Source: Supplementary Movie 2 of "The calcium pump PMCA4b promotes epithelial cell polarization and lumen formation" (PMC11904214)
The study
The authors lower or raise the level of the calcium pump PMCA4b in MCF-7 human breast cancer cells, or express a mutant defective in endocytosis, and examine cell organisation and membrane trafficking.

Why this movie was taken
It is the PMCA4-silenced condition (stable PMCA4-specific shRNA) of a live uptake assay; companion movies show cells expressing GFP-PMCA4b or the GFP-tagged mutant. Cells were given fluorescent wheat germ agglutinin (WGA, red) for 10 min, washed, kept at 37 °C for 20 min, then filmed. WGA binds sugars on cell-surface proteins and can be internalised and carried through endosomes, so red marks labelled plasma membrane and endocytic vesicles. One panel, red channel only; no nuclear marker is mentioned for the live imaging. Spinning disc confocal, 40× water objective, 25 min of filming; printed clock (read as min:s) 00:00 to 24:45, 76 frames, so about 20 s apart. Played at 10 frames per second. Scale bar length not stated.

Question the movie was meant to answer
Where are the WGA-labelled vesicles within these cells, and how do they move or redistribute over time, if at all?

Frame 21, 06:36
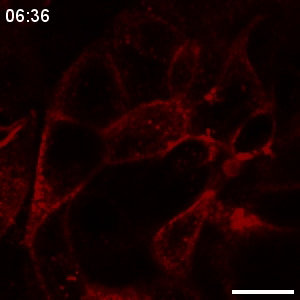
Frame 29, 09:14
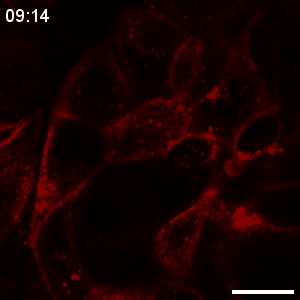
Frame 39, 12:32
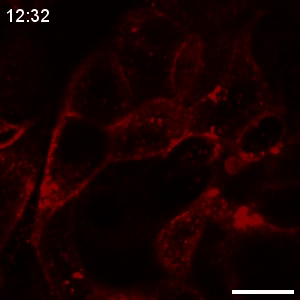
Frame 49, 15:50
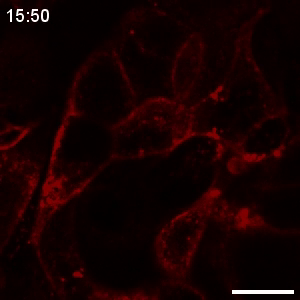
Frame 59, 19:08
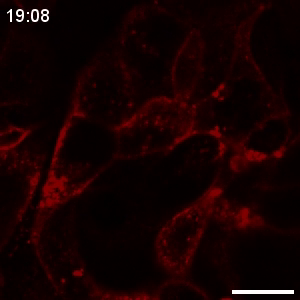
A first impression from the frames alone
One silenced cell builds a lasting juxtanuclear WGA pool while most neighbours stay dispersed. The frames show converging borders and a few spots at frame 1, a lumpy patch from about frame 18, a broad patch by frame 24 and a large anchored pool by frames 54-61. It travels with the cell as the sheet drifts. Endocytosed glycoproteins commonly reach perinuclear recycling, Golgi-associated or late compartments. The inference is that this cell can still gather cargo on one side of its nucleus despite the silencing, perhaps because knockdown is uneven or because its free edge gives it a polarity cue. A slow depth change could supply part of the gain.

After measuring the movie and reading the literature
One silenced cell's dye cluster brightens, cause unresolved
In one breast cancer cell with the calcium pump silenced, a lasting cluster of what looks like swallowed dye brightens beside its probable nucleus, but several neighbours change their outline in the single imaged slice during the same film, so active gathering cannot be told from a change of depth.

The tests that would settle this cannot be run: the film is one plane, with no nuclear dye, organelle marker, PMCA4 label or scrambled-shRNA movie.

WGA taken up from the cell surface commonly reaches recycling or Golgi-region compartments near the nucleus. The first reader saw one silenced cell at a gap build such a pool. The picture is confirmed for that cell, 1 of about 11 scorable by eye in this movie. A granular patch in the gap-side corner passes half-maximum at frame 23 and lasts to the end, its bright area shrinking late while its core stays bright. It is the strongest drift-corrected gain in the field, 35 to 91, and is not saturation, bleaching or display scaling.

Whether the cell actively gathers label is unresolved. Four of 10 scorable neighbours clearly change section during the film: one loses its outline, two pass from texture to a dark outlined section, and one emerges as a new ring. The pool cell's own dark interior shrinks and its diagonal border brightens nearly threefold, without dimming of the gap membrane. Cytoplasm between the pool and the dark interior also gains. These favour an existing cluster entering the section.

Other results go against that. Four neighbours look stable and two are equivocal; field sharpness shows no focus trend; fine-scale coupling of the pool to the diagonal border is near zero, though moderate to dark area and field mean. The apex below the pool dims from 61 to 35, which transport would explain, although most pool growth came first. The rise of label in the corner fits either account. Image steps shared with Movie 3, not Movie 1, say nothing direct about depth. I put depth or shape change at about 55% as main cause and true gathering at 40%; both may act.

Bright clusters also rise in both other movies, in 3 of 3 hand-picked foci with GFP-PMCA4b and clearly in 1 of 2 with the mutant. So growth is not peculiar to the silenced cells, and no control movie tests specificity.

The paper cites this movie for randomly placed vesicles. Fig. 5 shows a broad but not flat silenced distribution, which one one-sided cell does not contradict. Juxtanuclear WGA on this time scale is known in fibroblasts. What remains new is one cell in one plane. Uneven knockdown and a free-edge cue are untested ideas. The useful lesson is caution: single-plane films alone cannot time the building of a vesicle pool.

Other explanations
1) True gathering of internalised WGA in a juxtanuclear recycling, Golgi-region or late compartment: about 40% as main cause. For: chase window of 20-45 min fits, strongest local gain in the field, granules rearrange after frame 49, apex below dims 61 to 35 while the pool gains. Against: most pool growth (31 to 83 by frames 19-24) precedes most apex dimming (61 to 57 then), distal cytoplasm does not deplete, the gap membrane does not dim; no vesicle stream seen by eye at 20 s spacing, and vesicles were not tracked. Both causes may act together. 2) Tilted membrane fold: about 5%. For: growth starts against the gap membrane and the pool touches the converging walls. Against: lumpy separate granules, changing arrangement. 3) Uneven knockdown and 4) free-edge cue: untested, one cell. 5) Bleaching, saturation, display scaling or codec as cause of a local rise: rejected.

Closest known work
Nearest opened: PMC11430300. Human fibroblasts, WGA-FITC 60 min pulse and 30 min chase: mostly perinuclear vesicles and weaker juxtanuclear Golgi-like signal. Same: juxtanuclear WGA on this time scale. Differs: fixed fibroblasts, no PMCA4, no live growth. PMC11904214 (source, opened): one-sided collection with PMCA4b, random with silencing. PMC10629497 (opened): Golgi orientation to a leading edge in HeLa, and reports that orientation is not always found; no WGA or PMCA4. PMC11853475, PMC8740049, PMC5201024: search text only. What is left as new is only that 1 silenced MCF-7 cell shows a one-sided WGA pool that brightens in one plane.

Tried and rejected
Saturation, bleaching, global brightening: rejected. Hand-mask bias: moving discs and an automatic gain map agree. Common stage motion: y steps match Movie 3, not Movie 1; slow x drift correlates at all lags and is uninformative. Correlations of raw time courses (for example -0.96 with the cell across the gap) were set aside because any two trends correlate. Local depletion test: distal cytoplasm rises (against local supply), apex falls (for it), so split. My earlier draft cited a dark gap between granules and the diagonal border; the frames do not support that and it is withdrawn.

